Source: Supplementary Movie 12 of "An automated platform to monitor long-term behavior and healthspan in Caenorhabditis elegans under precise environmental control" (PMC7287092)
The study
The authors built an automated microfluidic system that houses single worms in separate chambers under controlled temperature and food, and films each one repeatedly from the L4 larval stage onward, in different genotypes, food levels and temperatures.

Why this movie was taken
It is one of three example time-lapses of individual daf-16 insulin/IGF-1 pathway mutants (allele mu86). One worm is in a circular chamber 1.5 mm across, in liquid with flowing HB101 bacteria; C22 prevents viable progeny. It was kept at 20 °C and food OD600 10 from L4 to Day 1 adult, then at 25 °C and OD600 5 from Day 2. Monochrome camera, red LED light, no fluorescent marker. The system records 10 s clips at 14 fps twice an hour; the movie joins clips from successive ages, shown at twice real speed, so time jumps between clips. Printed labels give the stage or day of adulthood. No scale bar is visible in the frames supplied.

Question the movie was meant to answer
How do the worm's movement, posture and appearance compare at different ages in the chamber?

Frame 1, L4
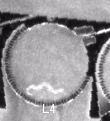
The animal is a single *C. elegans* hermaphrodite lacking working DAF-16, the FOXO transcription factor that insulin/IGF-1 signalling through DAF-2 normally holds out of the nucleus. When that signalling falls, DAF-16 turns on stress-resistance and maintenance genes; mu86 is a deletion allele, and from other work such mutants develop fairly normally but age faster. The experiment asks how their movement, posture and appearance hold up with age.

Movement comes from four longitudinal bands of body-wall muscle. Motor neurons excite one side while GABA neurons relax the other, and proprioception passes each bend along the body, pushing against liquid, floor or wall. The pharynx pumps in the flowing HB101 bacteria that fuel growth.

Here the L4 larva, the last stage before adulthood, holds several alternating bends along a slender body, with one end curled into a tight hook. Dorsal and ventral muscles are therefore contracting in opposition at different points, as expected of a working motor circuit. The many short bends look more like a crawling wave than the broad C-shapes of free swimming, but one frame cannot show speed or direction, nor which end is the head. Spanning under half of the 1.5 mm chamber, the larva probably has growing left to do. This is the youthful baseline.

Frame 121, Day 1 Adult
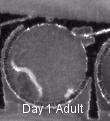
The larva became a young adult, and the main visible change is girth: the Day 1 body is clearly thicker. Food taken in by pharynx and intestine probably paid for this, with the growing intestine and a germline now making oocytes filling out the body and the hypodermis secreting a new adult cuticle. Traced along its bends, the body is only slightly longer, so its short span at L4 partly reflected folding and was weak evidence of small size.

In the L4 clip, the larva first held its zigzag posture almost in place, then opened its hooked half into a broad arch while the other half stayed lightly bent. The motor circuit can thus pause and reshape one region; dwelling on food or drowsiness before the moult could explain the pause. The adult shows fewer, shallower bends, but one pose is not evidence of decline. The new clump by the wall could be inviable eggs or aggregated bacteria.

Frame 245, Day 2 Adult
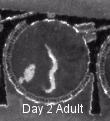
The Day 1 adult's motor circuit sends strong bending waves along the whole body, so its earlier shallow pose was momentary. Bends start at one end, which sweeps away from the wall and then curls over, and they run toward the thin, whip-like end at up to roughly 0.3 body lengths per second. The thin end is probably the tail, which would make these forward waves. In the last second the pattern turns round: the thin end hooks, its bend moves back up the body, and the other end unfolds. This looks like the start of a reversal, for which *C. elegans* uses a separate set of excitatory motor neurons, the A class (PMC5780044). The worm reorients without crossing the chamber, so it may be slipping in liquid or dwelling on abundant food.

By Day 2 the worm measures much the same along its bends, about 0.9 mm, and still holds several of them. No motor or postural decline is evident.

A larger, granular clump now lies across the chamber. Since egg laying is normally heavy at this age, eggs made inviable by C22 seem likelier than before, though aggregated bacteria remain possible. The darker medium fits the halved bacterial density, but illumination may also differ.

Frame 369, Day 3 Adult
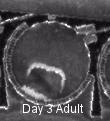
The Day 2 worm first holds its alternating bends almost still, then its motor circuit sends them along the body as a slow wave. In the second half of the clip, the bends shift by about a third of a body length from the thicker, hooked end toward the thin, tail-like end, at somewhat under 0.1 body lengths per second. The thin end is swept to one side and then back as each bend reaches it. This is probably a forward wave, with muscle relaxing behind each bend and contracting ahead of it. It is about a quarter as fast as the Day 1 waves and the mid-body barely moves, so it slips in liquid or is too brief to carry the animal. Dwelling on food would suit a slow wave, though reduced drive after the change in temperature and food at Day 2 is also possible.

By Day 3 the worm forms a broad arch, with both ends bent to one side of a nearly straight middle. Muscles on that side are probably shortened at both bends, as in a turn or swimming stroke. The body measures about a tenth longer along its curve, suggesting growth continues, and no decline is evident.

The clump stayed still through the Day 2 clip, so it is inert; by Day 3 clumped material lies along the wall, perhaps carried there by flow or newly laid eggs.

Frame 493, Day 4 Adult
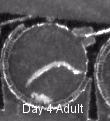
The Day 3 worm relaxes its two end bends rather than travelling. One end swings outward until it lies almost in line with the body, while the other first curls tighter and then opens. Muscles at the two ends are therefore controlled partly independently, and the mid-body stays nearly in place. Most of this happens early, and by the end of the clip the worm is almost still. Such gradual reshaping makes the swimming stroke I suggested less likely. Dwelling on food still fits, but so would early loss of drive to move.

By Day 4 the worm lies in one shallow, smooth arch, one end near the wall. It measures about 1.1 mm along its curve, roughly a tenth more than on Day 3, so it is probably still growing, although the faint, tapering tips on Day 3 may hide some of that animal's length. Fewer bends in one pose do not show motor decline.

The inert clump has become shorter. Flow may have carried material away faster than it was added, as expected if egg laying is waning, but dispersing bacteria could look the same.

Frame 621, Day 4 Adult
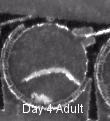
The Day 4 worm makes only slow, small adjustments over this clip, with no body-length wave and almost no travel. The arch flattens along most of the body while the bend nearer the wall sharpens, so muscle tone is being redistributed rather than passed along in a crawling rhythm. The wall-side tip stays flexed outward for most of the clip, then straightens to point along the body at the end, touching or nearly touching the wall. Motor control of that end is therefore still working.

The middle shifts sideways by about 0.1 mm instead of sliding along its own length. This could come from the changing posture, pushing against the wall, or liquid flow; the still clump does not rule out flow, since it may be stuck.

Compared with the deep bends on Days 1 to 3, this is the quietest clip so far. Early motor decline is possible without DAF-16, but dwelling on food or a sleep-like pause would look the same.

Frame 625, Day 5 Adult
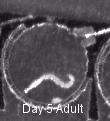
By Day 5 the worm's motor circuit is again bending the body in alternating directions, so the flattened Day 4 posture was not a lasting loss of bending. The mid-body arches one way, the next stretch bends the opposite way, and the far end curls into a hook. Muscle on opposite sides must therefore be shortening at different points along the body, which makes a behavioural pause more likely on Day 4. This is one pose after a jump in time, though, so slower movement or weaker drive could still be present.

Body length along the curve is about the same as on Day 4, so growth in length may now be levelling off. The body also keeps its girth, with no obvious shrinkage.

The clump is now a small, compact mass at a different place by the wall, so flow or the worm has probably cleared or shifted most of it. Waning egg laying as self-sperm run out would fit, but its contents remain unresolved.

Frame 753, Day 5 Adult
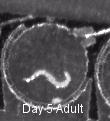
The Day 5 worm is bending in a more wave-like way, so its motor circuit can still shift contraction along the body. For much of the clip, the unhooked end does most of the work: it dips, then straightens and extends into a thin line. Later it shortens its reach and adopts a sharper S-bend, while the mid-body arch comes to lie nearer that end and the opposite hook broadens. Both bends end roughly 0.1 mm toward the unhooked end, with a slight rebound.

Body-wall muscles are probably relaxing behind each bend and contracting ahead of it, as in a partial crawling wave. The body gains little ground, so the wave may be slipping in liquid or too brief for propulsion. The thin tip suggests tail, but its sweeping could be head searching, so forward and reverse remain unresolved.

This strengthens the case that the quiet Day 4 clip was a pause, though slower ageing-related movement is not excluded. The clump stays put.

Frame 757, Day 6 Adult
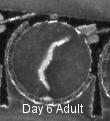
By Day 6 the worm holds a more extended posture, with body-wall muscle still bending it at several points. Both end regions turn gently toward the same side, and a slight opposite bend lies between them. The tips are about four-fifths of a body length apart, compared with under two-thirds at the end of the Day 5 clip, so the deep hook has gone. That could be a moment in a crawling cycle, a pause with low muscle tone or weaker bending drive; one pose cannot separate these, and the angular corners may be low resolution rather than stiffness.

The worm now lies across the middle of the chamber, so it moved between clips, by crawling or by drifting with flow. Body length and girth are essentially unchanged, with no visible wasting, although early decline inside the muscle or nerve cells would not show here.

The clump looks flatter and lies about 0.2 to 0.3 mm along the wall from its Day 5 place, so flow or the worm probably dislodged or replaced it.

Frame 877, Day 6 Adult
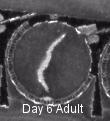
The Day 6 worm is mostly resting, with slow activity in one end of the body. The end farther from the clump swings until it lies nearly in line with the mid-body, moving its tip by about 0.1 mm. Muscle on the inside of that bend is probably relaxing as the opposite side regains tone. The sharp corner opens into a gentler curve displaced toward the mid-body, so it was not a fixed stiff kink. A very slow bending wave could also cause this shift, but it hardly propels the animal: the other bend persists, only slightly broader, and the tip near the clump advances by a few hundredths of a millimetre, which straightening could explain.

This makes the extended pose unlikely to be an instant of vigorous crawling. Quiet clips on Days 4 and 6, separated by a more active Day 5, suggest intermittent movement. Dwelling or rest fits, but so does falling motor drive, which other work would lead us to expect early without DAF-16.

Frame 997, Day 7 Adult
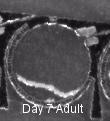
By Day 7 the worm rests almost fully extended, and its motor circuit makes only a slow, local adjustment. Its tips begin the clip nearly a full body length apart, so body-wall muscle is holding even shallower bends than on Day 6. Two opposite bends in one half then deepen gradually, most noticeably late in the clip, carrying that half about 0.1 mm toward the wall while the other half barely moves. Because both bends sharpen, opposing muscles are probably shortening beside each other; simple drift fits less well, though flow could help. No wave travels the body, and the worm gains no obvious ground.

This second quiet, straightened clip in a row makes falling motor drive somewhat more likely, as expected without DAF-16, but dwelling or rest still fits. Length and girth hold, so no wasting is visible. The worm relocated between clips, while the clump has scarcely grown or moved, consistent with little or no new egg laying.

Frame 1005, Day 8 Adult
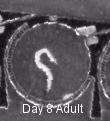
At the very end of the Day 7 clip, the worm's posture changes within about a fifth of a second: the bend in the previously active half straightens, the mid-body crest rises about 0.1 mm, and a new opposite bend forms in the formerly quiet half. If the footage is continuous, the motor circuit has broken a quiet spell with a fast stroke of the whole body, about as quick as a swimming stroke and far quicker than the slow adjustments before it. The new shape shows only immediately before the cut, though, so it could instead belong to another recording made at this age. It therefore shows that the worm could still form large bends around Day 7 more securely than how fast it made them.

By Day 8 the worm curls one end into a deep hook, then partly opens it, swinging the thin tip outward by about 0.1 mm while the rest barely shifts. Muscle inside the hook is probably relaxing as the opposite side contracts, so large bends remain possible. Slower initiation or poorer travel could still reflect ageing without DAF-16.

Length and girth hold. The similar-sized clump lies about 0.3 mm along the wall, so flow or the worm probably moved it.

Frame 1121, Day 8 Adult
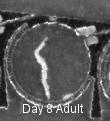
The Day 8 worm now sends a bending wave along its whole body, showing that its motor neurons can still coordinate muscle from end to end. The deep hook opens first as that end swings outward. A new opposite bend then forms behind its tip, followed by another, and the bends shift toward the other end, growing shallower. Muscle is probably contracting ahead of each bend and relaxing behind it, timed by proprioception.

After the hook opens, the wave advances at roughly 0.05 body lengths per second, a fraction of the speed on Day 1 but not far below the slow Day 2 wave. It produces little travel: the bends themselves slide through the chamber, and the trailing end moves only about 0.1 mm toward the wall, partly because the body straightens. Slipping in liquid would explain this, although weak force could contribute.

The leading end starts the bends, then briefly curls and re-extends, so it is probably a searching head making a forward wave; a tail starting a reversal remains possible. Intermittent activity fits better than a steady loss of movement since Day 2, although one clip per day cannot exclude slowing. The clump stays put.

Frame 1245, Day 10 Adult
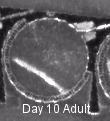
The Day 9 worm bends no further; it only turns very slowly as one piece. The end in open liquid creeps sideways by about 0.02 mm over the clip while the mid-body and wall-side part hardly move, turning the body by about 2° without changing its one broad bend. A limp or stiff body nudged by flow would do this, though faint muscle tone cannot be excluded. It is by far the quietest clip yet. Because Day 8 still brought a full wave, this could be deep rest, but it strengthens the case for age-related loss of drive or muscle function without DAF-16. Death is also possible.

By Day 10 the worm lies almost straight, without alternating bends, one end at the wall. Balanced or low muscle tone would give this posture. The change since Day 9 could mean it moved between clips, but flow could also straighten a limp or dead animal. Followed to its faint wall-side tip, the body is about 1.1 mm long, as on Day 8, so it has not measurably shrunk.

The smaller clump had returned on Day 9 to roughly its Day 7 place, about 0.4 mm along the wall from Day 8, and is not distinct by Day 10. Diffuse material now hangs across the chamber, possibly bacteria or debris.

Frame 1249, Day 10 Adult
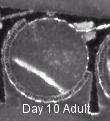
The Day 10 worm produces no detectable movement over this interval: both ends and the mid-body stay in place, and the nearly straight posture neither deepens nor relaxes. Its body-wall muscles are therefore either inactive or holding a steady, balanced tone, with no bending signal from the motor circuit strong enough to see.

After Day 9, when the body only crept round without bending, this makes lasting loss of movement more likely than an ordinary pause, since the earlier quiet clips still showed slow reshaping. Without DAF-16, weakened stress resistance and tissue maintenance could have hastened failure of neurons or muscle. Death is plausible but far from established: in another daf-16 worm filmed in this study, still clips on Days 10 and 11 were followed by clear bending on Day 12. Pharyngeal pumping is not resolved here and the worm is not prodded. The body keeps its outline and girth, with no visible breakdown.

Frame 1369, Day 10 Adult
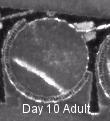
The Day 10 worm still shows no visible movement through the end of the clip: both tips, the slight mid-body bend and the body outline stay in place. Its motor circuit is therefore driving no detectable bending, not even the slow local reshaping that marked the quiet clips on Days 4, 6 and 7, and it does not even creep as it did on Day 9. The faint diffuse material also stays roughly where it was, so neither the worm nor flow is visibly stirring it, although it may be stuck to a surface.

Lasting paralysis or death is now a serious possibility, but this is more of the same clip rather than an independent test. In other work, dying *C. elegans* pass through a transient muscle contraction that shortens the body, though it is smaller in old age and not seen in every worm (PMC5863043). This body is no shorter than on Day 8, so it gives no sign of that contraction here. Without prodding or visible pharyngeal pumping, death cannot be confirmed.

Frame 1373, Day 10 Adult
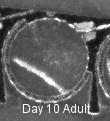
The Day 10 worm again makes no visible movement: both ends, the slight mid-body bend and the girth stay the same, and small brightness differences at the wall-side tip are no larger than image noise. Its motor circuit and body-wall muscles therefore produce no detectable bending, although the cuticle and body outline remain intact, with no visible breakdown. This extends the same still clip, so it adds little to the choice between paralysis, death and very deep rest.

Taken together, the clips show large bends or waves on several days through Day 8, then only a slow, unbending drift on Day 9 and nothing on Day 10. For this animal, that looks more like late, fairly abrupt loss of movement after intermittent activity than a steady decline. Failing neurons or muscle without DAF-16 would probably explain it, but sparse clips could hide a gradual decline, and one mutant without a wild-type comparison cannot show that the mutation caused it.

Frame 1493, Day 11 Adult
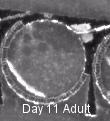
The Day 11 worm again makes no visible movement: both ends and its single smooth curve stay fixed through the clip, so body-wall muscle is producing no detectable bending. With a second completely still day after the unbending drift of Day 9, permanent paralysis or death becomes more likely, although without prodding neither can be confirmed and long rests remain possible in old worms.

Between clips the body shifted to lie along the wall, its curve roughly following the chamber's. Flow could have pressed a limp, passive body there, but unseen movements between the clips are not excluded. It measures about 1.0 mm, roughly an eighth shorter than on Day 10. The contraction that accompanies death, or loss of fluid and tissue, could shorten it, though a tip hidden at the wall is at least as likely. The outline is still intact, so no gross breakdown is visible.

Diffuse granular material now covers more of the chamber and hardly moves. Bacteria may settle or aggregate when no worm eats or stirs them, but altered flow, more bacteria entering or debris could look the same.

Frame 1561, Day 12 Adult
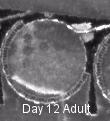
The Day 12 worm is still motionless: both ends and the shallow curve stay fixed relative to the chamber, so its body-wall muscles produce no detectable bending for a third recorded day. Late in this interval the whole scene jolts by up to about 0.03 mm; the worm shifts only with the chamber walls and makes no response of its own. Death or lasting paralysis now looks more likely than rest, though nothing here separates the two.

Between clips the body shifted about 0.3 mm along the wall while keeping nearly the same curve. Flow carrying a passive, fairly stiff body would explain this better than crawling, which would normally reshape it. Its length is about the same as on Day 11, so the earlier apparent shortening has not continued, which argues against steady shrinkage.

The body edge is less sharply defined. Early tissue breakdown or bacteria coating the cuticle could blur it, but so could a focus change. The granular material is denser around the worm, with a clearer zone on the opposite side; bacteria probably accumulate where flow is weak.

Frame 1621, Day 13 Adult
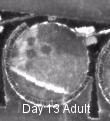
The worm stays motionless through the rest of the Day 12 clip, then appears almost perfectly straight on Day 13, having lost its shallow curve between clips. Its body-wall muscles drive no visible bending on Day 12; one Day 13 frame cannot show movement. One end has swung about 0.2 mm while the other stays near its old place, as if flow had pivoted a body caught at one end. Without wall pressure or uneven muscle tension, the cuticle would probably spring it straight, so death still fits better than recovered crawling, although an unseen movement is possible.

The body measures about a tenth longer, which argues against lasting shrinkage. Muscle relaxing after death rigor could lengthen it, but clearer tips could too. Its edge is sharp again, so the Day 12 blur was probably focus or coating rather than tissue breakdown.

Brighter, streaked material has gathered near one end, probably bacteria building up along flow paths that no active worm disturbs.

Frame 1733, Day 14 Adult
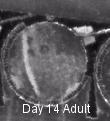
The worm's motor circuit drives no visible bending through the rest of the Day 13 clip: both ends and the straight posture stay fixed. By Day 14 the body has turned by roughly 50°, its middle has shifted about 0.4 mm, and it carries one shallow curve. The streaked material has also largely cleared, with separate patches now near the wall, so stronger flow probably moved worm and bacteria together. That fits a passive carcass better than crawling, although movement between clips remains possible, and one Day 14 frame cannot show motion.

The renewed curve means the body is still pliable and Day 13's straightness was not a fixed final shape; the cuticle, a collagen sheath that can outlast the tissues inside, would allow this. Length is about the same as on Day 13, again arguing against progressive shrinkage. The worm looks dimmer, but the whole scene has darkened with it, and its girth matches that of Days 7 to 10, so neither shows tissue loss. No gross rupture is visible.

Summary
*C. elegans* bends by contracting body-wall muscle on one side while relaxing the other. Motor neurons drive this, and proprioception passes each bend along the body. This animal lacked DAF-16, the FOXO factor that activates stress resistance when insulin/IGF-1 signalling falls. The slender L4 held several alternating bends, thickened by Day 1 and lengthened until about Day 4, from roughly 0.8 to 1.1 mm, as expected of adult growth. It made fast whole-body waves and a probable reversal on Day 1, a slow wave on Day 2, end-bend reshaping on Day 3, slow adjustments on Day 4, a partial wave on Day 5 and slow adjustments again on Days 6 and 7. An abrupt new shape ended the Day 7 clip. On Day 8 a slow bending wave ran along the whole body with little travel. On Day 9 the body only crept round by about 0.02 mm without bending. From Day 10 through the Day 13 clip no movement was measurable, although the body changed place between clips, probably carried by flow. Death is likely but untested. Granular material, probably bacteria, built up from Day 10. The outline was still intact on Day 14.

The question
The movie answers this partly. Posture went from many alternating bends at L4, through deep turns on Days 1 to 3, to shallower but changeable shapes on Days 4 to 8, then a straight or singly curved body from Day 9. Movement was greatest on Day 1, intermittent and mostly slow from Day 2 to Day 8, a bare drift on Day 9, and undetectable from Day 10 to Day 13; Day 14 is judged only from posture. Appearance changed mainly by early growth, with late dimming that illumination may explain. The Day 1, Day 8 and Day 10 clips show the contrast best. Stillness in a short clip is not death: another daf-16 worm from this study lay still on Days 10 and 11 and bent again on Days 12 and 13, and a wild-type worm that was nearly still on Day 15 bent on Days 17 and 18. Short clips, one animal per movie and the temperature and food change at Day 2 prevent measuring the decline or attributing it to *daf-16*.

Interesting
First, the worm made a full bending wave on Day 8, nearly as fast as on Day 2 though a fraction of its Day 1 speed, and did not bend in any later clip. Motor coordination may last until shortly before collapse. Confidence is moderate for the timing and low for the cause. The half-hourly recordings, gentle stimulation and calcium imaging of motor neurons and muscle could separate neural failure, muscle failure and death.

Second, measured length held at about 1.1 mm on Days 8 and 10, fell to about 1.0 mm on Days 11 and 12, then recovered by Day 13. Dying worms contract transiently, though less in old age and not always (PMC5863043), but a tip hidden at the wall could mimic this. Confidence is low. Sharper imaging with muscle calcium and the blue death fluorescence would test it.

Third, granular material accumulated around the time the worm stopped and partly cleared or shifted by Day 14. An active worm may limit bacterial build-up by eating and stirring. However, the other daf-16 worm's chamber grew hazy on Days 10 to 13, while that worm could still bend, so a change in flow or food could be the shared cause. Confidence is low. Labelled bacteria, flow measurement, and worm-free and paralysed-worm chambers would test it.

